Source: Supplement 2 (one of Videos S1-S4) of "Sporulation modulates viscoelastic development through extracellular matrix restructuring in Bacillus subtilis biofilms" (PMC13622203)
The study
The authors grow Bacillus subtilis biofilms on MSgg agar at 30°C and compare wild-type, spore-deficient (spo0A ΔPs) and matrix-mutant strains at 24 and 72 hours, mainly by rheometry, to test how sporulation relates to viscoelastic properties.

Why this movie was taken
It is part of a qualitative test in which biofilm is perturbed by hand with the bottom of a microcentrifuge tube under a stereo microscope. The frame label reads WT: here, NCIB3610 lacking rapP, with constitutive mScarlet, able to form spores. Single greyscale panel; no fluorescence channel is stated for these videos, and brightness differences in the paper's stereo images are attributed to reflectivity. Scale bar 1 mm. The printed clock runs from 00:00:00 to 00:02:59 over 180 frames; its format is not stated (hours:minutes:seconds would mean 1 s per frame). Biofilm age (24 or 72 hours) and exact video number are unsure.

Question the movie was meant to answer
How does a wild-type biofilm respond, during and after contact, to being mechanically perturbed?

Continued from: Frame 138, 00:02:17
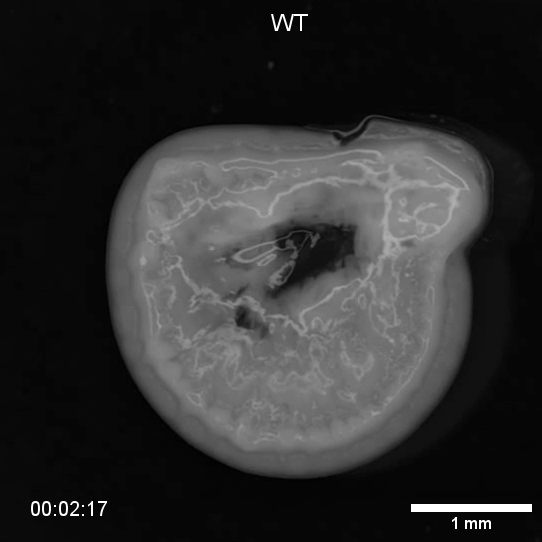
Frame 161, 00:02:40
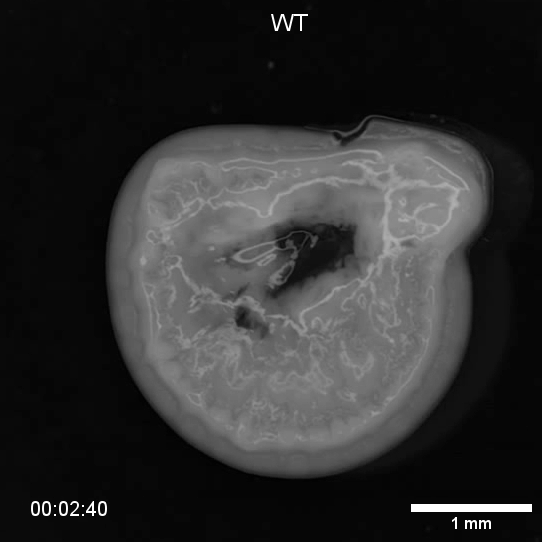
The bulk of the torn biofilm again did not measurably change: with the agar speck still, the lobe's outer edge, the rim notch, the pit and the trench walls all keep their places. The slender strip near the trench's roof continues to thin and its free end has drawn back by roughly another 0.02 mm, so slow drying, drainage or rounding probably continues there without moving the sheet. The plateau of the sheet has now lasted about 92 clock units, roughly twice as long as the visible slow recovery before it.

If these are seconds, the undisturbed material has kept its open trench and steep lobe for a minute and a half, so neither gravity nor surface tension is visibly rounding them off. That fits a cohesive soft solid that stored some of the stroke's energy, gave part of it back, and lost the rest to torn or rearranged links. Adhesion to the agar probably helps hold the displaced lobe, and slow flow over longer times remains untested.

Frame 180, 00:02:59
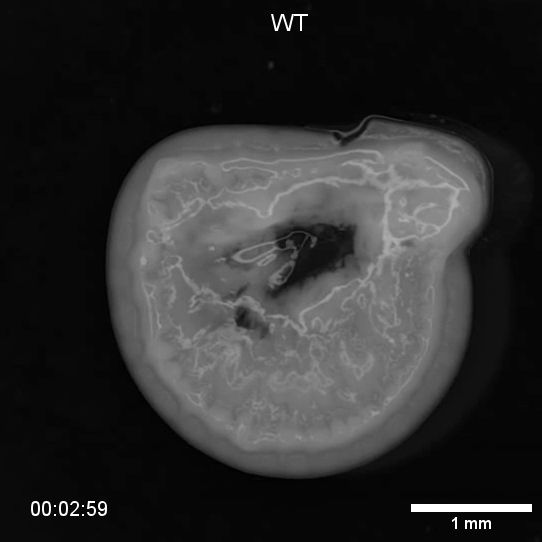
The torn biofilm ends the movie with its overall shape unchanged: with the agar speck still, the lobe's outer edge, the rim notch, the pit and the trench walls all hold their places. The plateau of the sheet has now lasted about 111 clock units. The slender strip near the trench's roof is nearly steady too, but it ends visibly thinner and shorter than when the plateau began, unlike the thicker strips. That is probably slow drying, drainage or rounding of a thin remnant.

Taken together, this wild-type biofilm behaved as a cohesive, viscoelastic soft solid. Under the tube its cells and matrix bunched, stretched and tore as a connected sheet. On release it recoiled quickly but only partly, crept back a little more over the next tens of clock units, then stopped with the damage in place. Broken or rearranged matrix links probably account for the lasting deformation, with adhesion to the agar helping to hold it.

The hand-applied force was not measured, so stiffness and yield stress cannot be given numbers here. Nor can any role of spores be judged without the spore-deficient and matrix-mutant biofilms.

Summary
A *B. subtilis* biofilm is a sheet of cells bound by secreted matrix, known from other work to be mainly exopolysaccharide and TasA fibres, and adhering to agar. At rest (00:00:00–00:00:12) the folded colony held its shape, moving only when the dish moved. The tube came over it at 00:00:13, and by 00:00:15 a light touch had left a crumpled patch at the centre. By 00:00:16–00:00:17, cells and matrix had piled into a connected bank while most of the rim stayed anchored, shifting by only a few hundredths of a millimetre. A wound was open at 00:00:18, though the far rim had returned to its place, and the tube returned at 00:00:19. At 00:00:20 a full-depth trench had opened while one rim sector was stretched about 0.75 mm beyond its original edge without breaking. After release, its edge had drawn back about 0.3 mm by 00:00:21 and up to about 0.05 mm more by 00:00:45, most of that within several clock units; the trench's end closed in by a further 0.05–0.1 mm over about twenty. From about 00:01:08 the trench, lobe and rim notch persisted almost unchanged to 00:02:59. Matrix links probably stored and returned some stress, while broken or rearranged links and adhesion to agar kept the rest.

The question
Partly answered. During contact, this wild-type biofilm deformed as a cohesive sheet: it crumpled and bunched (00:00:15–00:00:17), then stretched and tore (00:00:18–00:00:20) without visibly dispersing or stringing onto the tube. After contact it recovered fast but incompletely (00:00:21), crept slightly (00:00:22–00:00:45), then kept its damage (00:01:08–00:02:59). That is qualitatively a viscoelastic soft solid with lasting deformation, and the sequence is clear. In the study's companion movie of a biofilm lacking the exopolysaccharide genes (ΔepsA-O), the surface keeps reshaping for minutes after contact, so slow flow of that size would have been seen here. The force was unmeasured, loading was brief and uneven, the clock unit is assumed to be seconds, and this is one colony of uncertain age. Stiffness, yield stress and the roles of spores or matrix therefore cannot be determined from this movie.

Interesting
1. The rim stretched at 00:00:20 while the centre tore. Younger rim cells may make a more extensible material, or the rim may simply have been loaded differently. Low confidence. Test: microindentation and controlled pulling across the radius, with matrix and sporulation reporters.

2. Strips stayed in the trench through 00:02:59, suggesting that failure ran partly within the biofilm, so agar adhesion locally exceeded cohesion. Moderate confidence. Test: section the wound and stain residues for cells, TasA and exopolysaccharide; compare peel tests on matrix mutants.

3. A thin line lay up to 0.15 mm outside the original rim at 00:00:18, and another bordered the recoiling lobe from 00:00:21 and moved in with it. One slender strip near the trench's roof kept thinning, losing roughly a fifth of its bright outline between 00:01:08 and 00:02:59, while thicker strips did not. Fluid may be squeezed out, then drain or dry, making recovery partly poroelastic; residue or rounding of the strand could look similar. Low confidence. Test: add a water-soluble dye, vary humidity, and check whether relaxation time scales with contact area.

